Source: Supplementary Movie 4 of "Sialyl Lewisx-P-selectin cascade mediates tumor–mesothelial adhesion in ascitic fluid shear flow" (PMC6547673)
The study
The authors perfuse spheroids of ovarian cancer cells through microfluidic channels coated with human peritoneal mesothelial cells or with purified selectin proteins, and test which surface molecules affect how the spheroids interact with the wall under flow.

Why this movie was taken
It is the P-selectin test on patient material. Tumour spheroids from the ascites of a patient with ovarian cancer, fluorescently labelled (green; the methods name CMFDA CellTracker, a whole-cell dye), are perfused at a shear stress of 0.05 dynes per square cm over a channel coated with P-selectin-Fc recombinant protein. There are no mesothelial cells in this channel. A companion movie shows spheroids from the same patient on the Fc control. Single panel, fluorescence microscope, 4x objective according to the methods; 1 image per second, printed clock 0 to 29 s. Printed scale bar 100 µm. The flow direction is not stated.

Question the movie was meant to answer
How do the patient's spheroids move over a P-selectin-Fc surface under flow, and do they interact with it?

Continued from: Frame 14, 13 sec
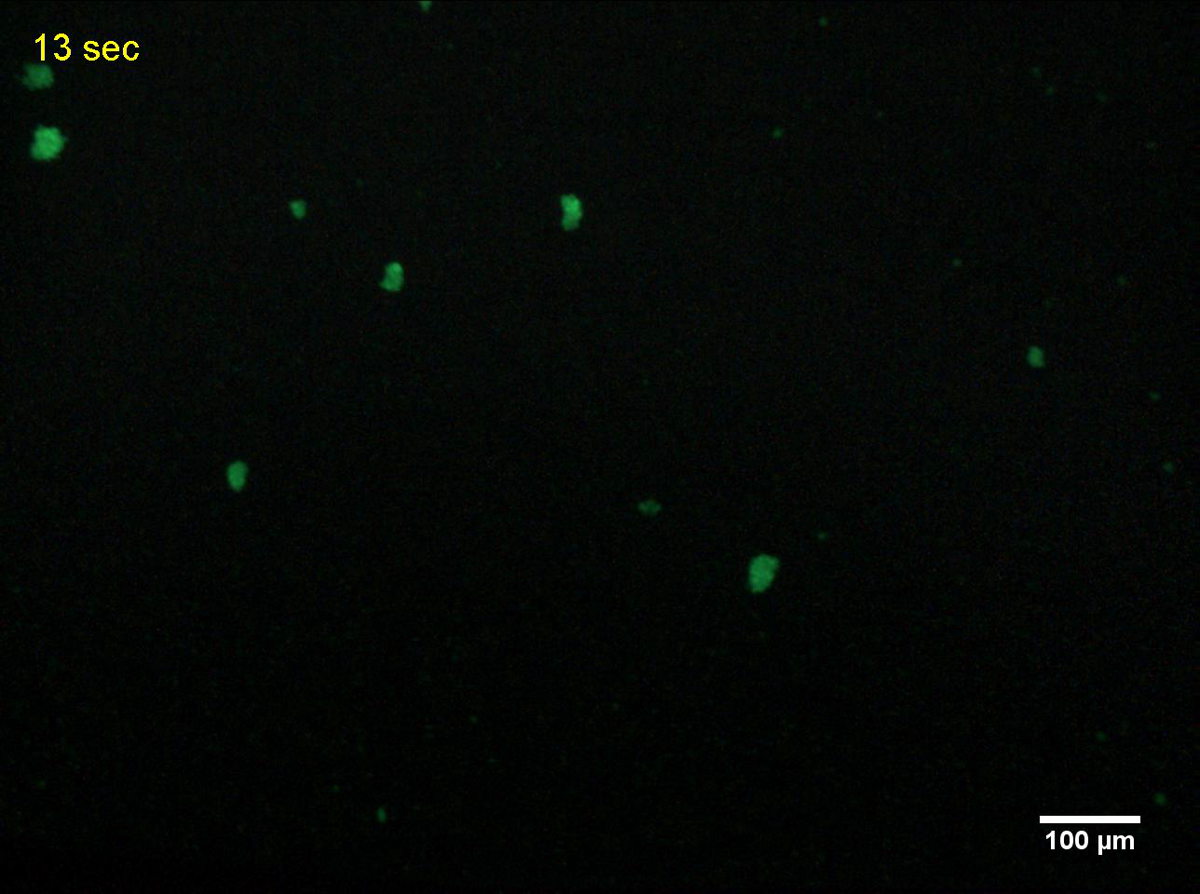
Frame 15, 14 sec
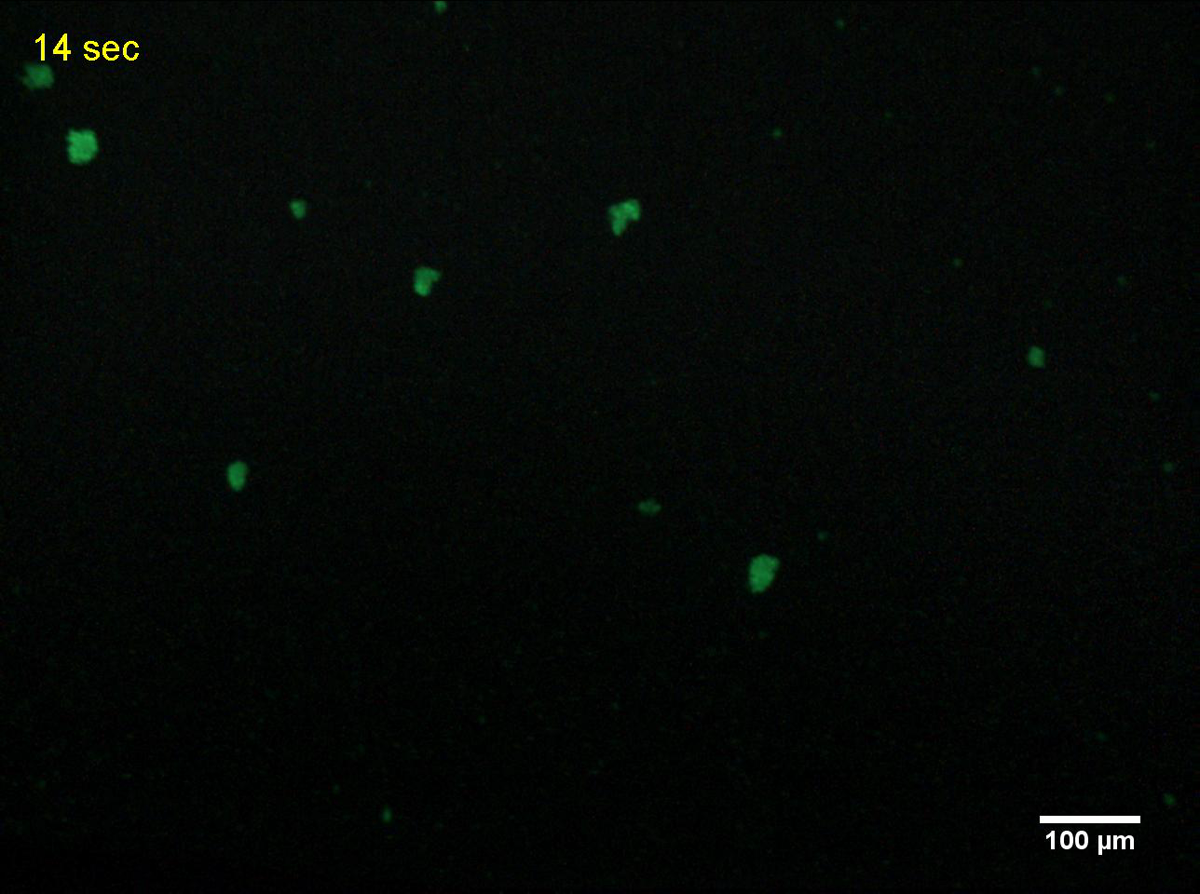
Two of the three travelling spheroids lurch forward as they turn, which suggests that P-selectin, if it holds them at all, does so only briefly. The three-lobed cluster covers about 53 µm, up from 34, and the middle one about 32 µm, up from 19. Both go from upright, compact outlines to notched ones with a lobe reaching downstream, as though pivoting over a contact point. Rear bonds failing during rolling would do this, but so would an uneven, unbound cluster tumbling in shear, and 53 µm/s is close to free near-wall speed for its size.

The newcomer, although broader, keeps to about 34 µm/s while its outline changes only modestly. With this spheroid steady, a pump surge is unlikely. Its pace is no slower than that of unarrested spheroids from the same patient on Fc, about 24–30 µm/s on average, so nothing here shows the wall braking it.

All six held bodies stay put, including the small downstream one, so its slip still has not become release.

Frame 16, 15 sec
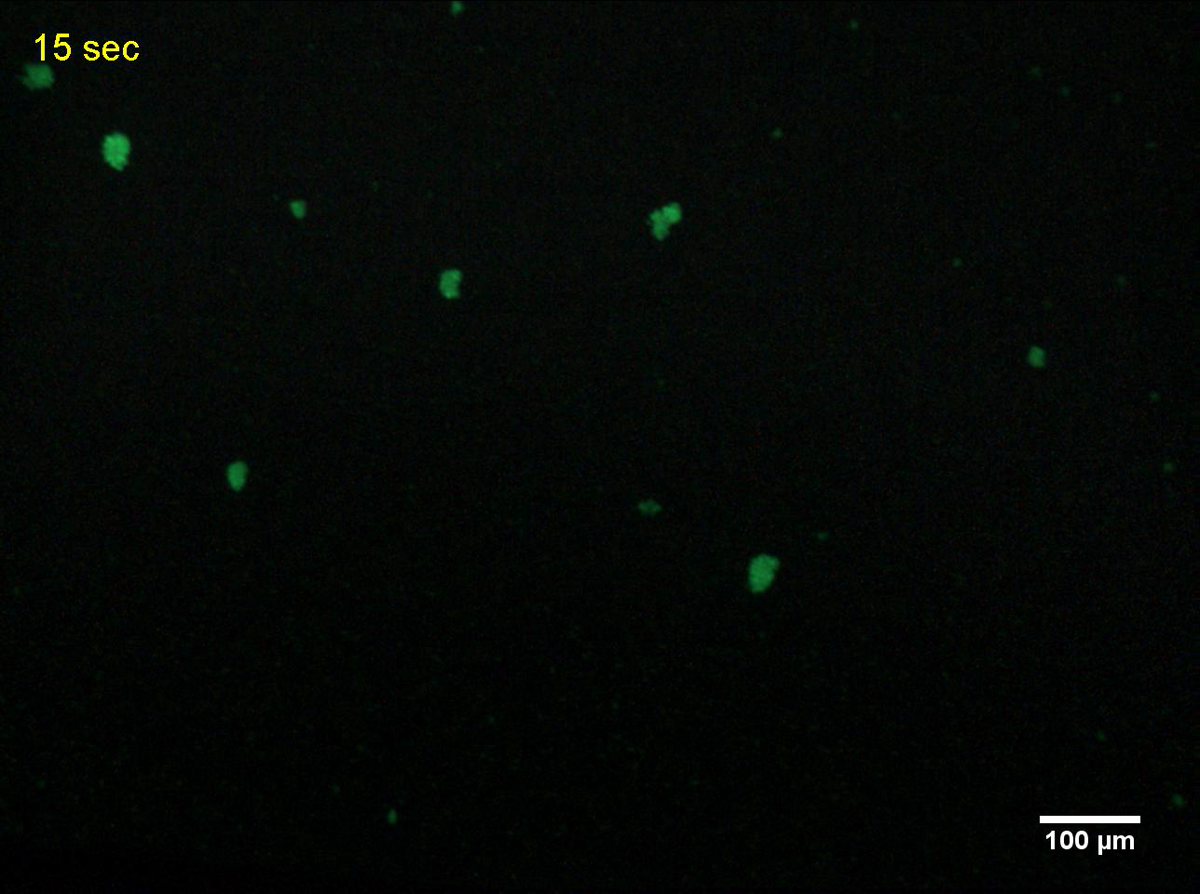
The travelling spheroids are again moving in bursts that don't last, as expected when an uneven cluster rolls or tumbles near a wall and different lobes come close to it. The three-lobed cluster drops from about 52 to 40 µm/s and the middle one from about 33 to 24, its pace for much of the movie. As the middle cluster slows, its projecting lobe swings round and leaves a compact, C-shaped outline. That ties its speed to orientation as much as to bonding: P-selectin bonds re-forming under a new lobe would brake it, but shape alone could too.

The rounder newcomer advances about 34 µm for another second, even while its outline turns from squarish to taller. Its evenness shows no sign of stop-and-go tethering, though smooth rolling on many short-lived bonds would look similar.

All six held bodies stay put as these clusters travel, so arrest still depends on the individual spheroid rather than on flow, whether through P-selectin or nonspecific sticking.

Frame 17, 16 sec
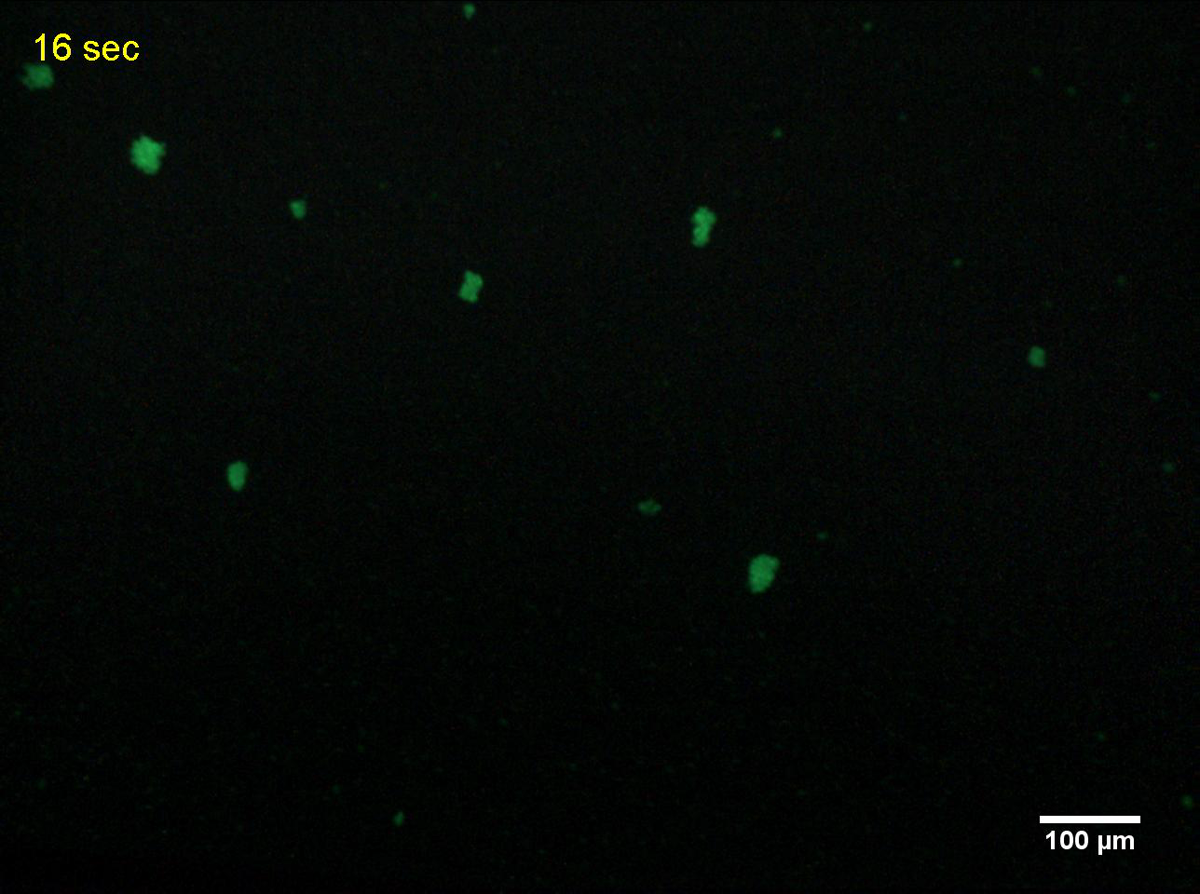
The three travelling spheroids roll or tumble on without a clear change of pace, so none is being captured by the P-selectin wall now. The three-lobed cluster covers about 38 µm, the newcomer about 31 and the middle cluster about 21, each within a few micrometres of its previous second. Yet all three turn: the three-lobed one stands upright, the newcomer becomes knobblier, and the middle one changes from a C to a four-cornered outline. My last note tied the middle cluster's speed to its orientation, but this turn barely changes its speed, so that link looks weaker.

Drifting specks travel only about 8–13 µm/s, as expected for small bodies in the slowest fluid near the wall. Size may therefore explain part of the middle cluster's lag behind the newcomer, without stronger P-selectin bonding. The six held bodies stay arrested, the clearest sign of adhesion, though it could be nonspecific.

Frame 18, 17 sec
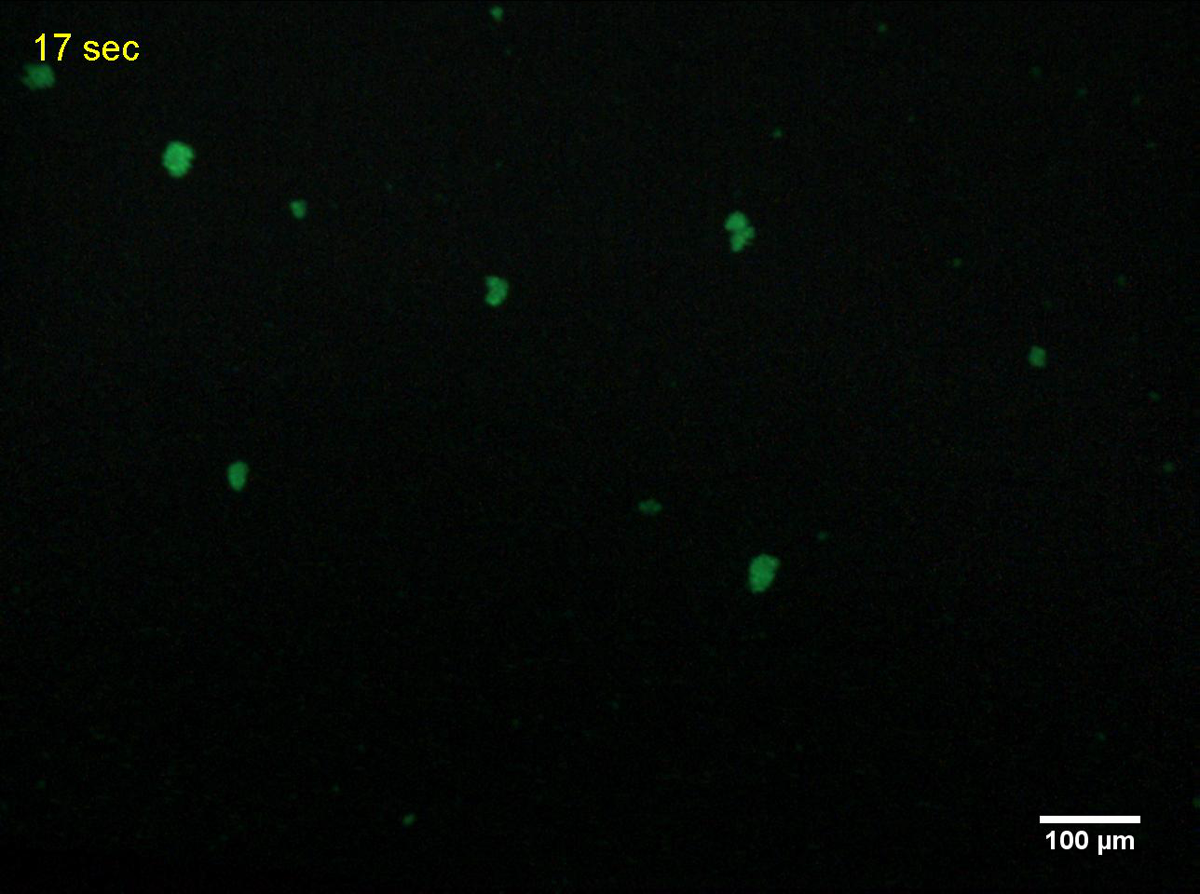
The three travelling spheroids keep turning at nearly constant speed, so the P-selectin wall neither captures nor clearly releases any of them. The three-lobed cluster covers about 37 µm and again shows distinct lobes, the newcomer covers about 31 µm and becomes rounder, and the middle one covers about 25 µm as a notch opens on its upstream side.

A small body near the top edge, about 12 µm across and perhaps a single cell, travels about 28 µm, so my remark that small bodies sit in the slowest fluid does not hold for all of them. It covered only about 12 µm the second before, so this is a burst rather than its usual pace, and it says little about whether the broader newcomer is being braked. A small body is lifted, dropped or briefly tethered more easily than a spheroid, and any of these could make it so uneven.

All six held bodies remain arrested.

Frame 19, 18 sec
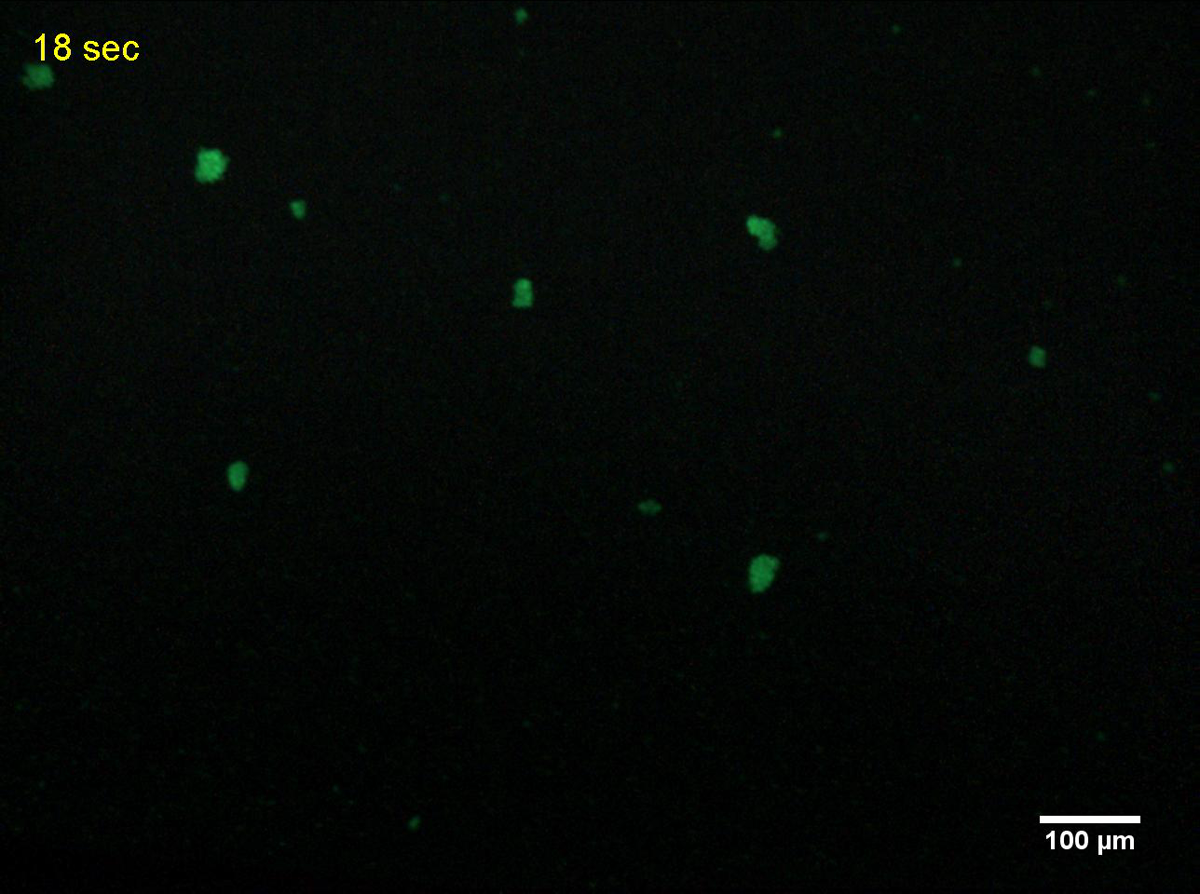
The three-lobed spheroid is being braked again near the P-selectin wall, showing once more that its fast runs do not last. It covers about 23 µm, down from about 36, while the newcomer holds near 33 and the middle cluster near 26, so the slowdown is local and not a drop in flow. It has gone from fastest to slowest of the three without any visible change in size, so size alone cannot set these speeds.

It still turns as it slows, its upright lobes swinging into a slanted outline. At 11 s I linked its braking to reduced turning, but here the two separate. New short-lived bonds under whichever lobe meets the wall could slow it this way, as could an awkward orientation during unbound tumbling.

The middle cluster's notch has rotated out of view and the newcomer looks squarer, both with little change in pace. All six held bodies stay arrested.

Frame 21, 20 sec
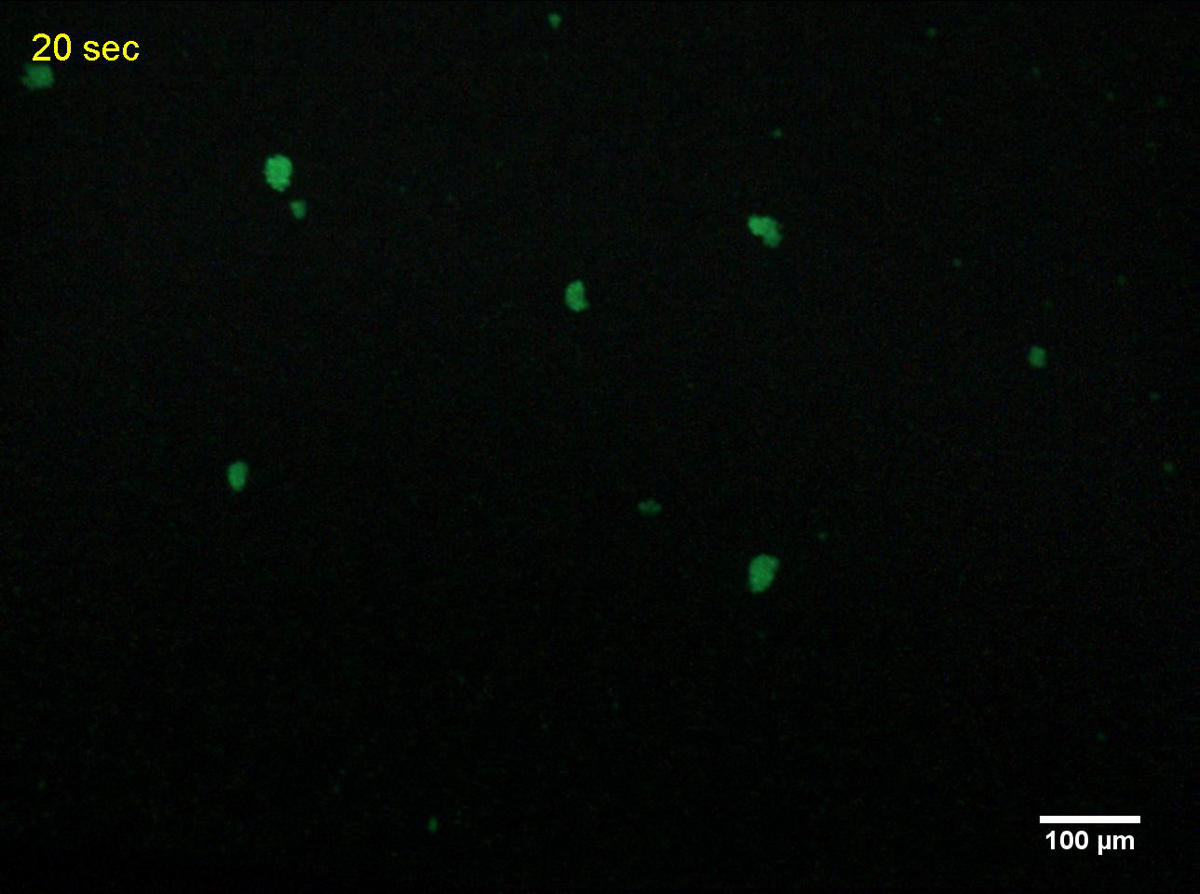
The P-selectin wall appears to have caught the three-lobed spheroid, the most erratic of the travellers. After braking to about 23 µm/s, it advances only about 3 µm over these two seconds. It has not frozen completely, because its lobes pivot slightly and its downstream end reaches forward. That would fit a cluster hanging on a few bonds while drag swings it into a more stable contact, where further bonds could form. No neighbouring cluster blocks it, but two seconds cannot show how lasting the arrest is, and nonspecific sticking remains possible.

Flow continues: the newcomer still travels about 31–37 µm/s and the middle cluster about 26, both turning. The newcomer draws close to a small held body without visibly slowing or displacing it, and the six earlier held bodies stay put.

The small body near the top edge now covers only about 17 µm/s, half the newcomer's pace, so its faster seconds did not last.

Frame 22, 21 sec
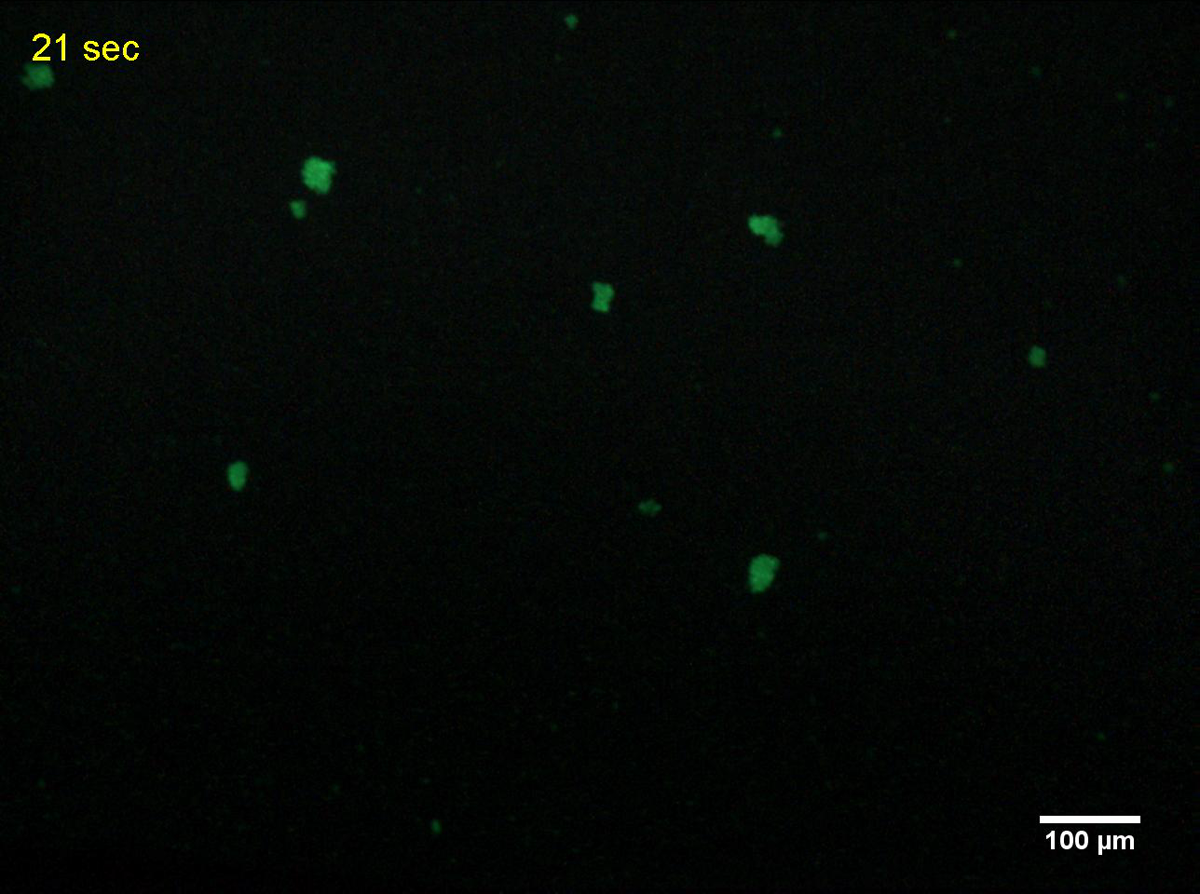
The P-selectin wall keeps its hold on the three-lobed spheroid, which shifts only about 1 µm with a slight change of outline. Its swing on the wall has nearly ended, as if it has settled into a steadier contact, probably with more bonds sharing the drag, although nonspecific sticking would look the same. Seven of the larger bodies are now arrested.

The newcomer passes close by a small held body and speeds up slightly, from about 33 to 37–42 µm/s, as a lobe turns downstream. The small body stays put, so even a near pass by a larger cluster does not free it, and the newcomer gains no hold there.

The middle cluster covers about 26 µm while turning from a C to a four-cornered outline, a sequence also noted at 15–16 s. If that is one full turn, it travelled about 125 µm, more than its circumference of roughly 80–90 µm, which suggests slipping as well as rolling. One image per second could have missed a turn.

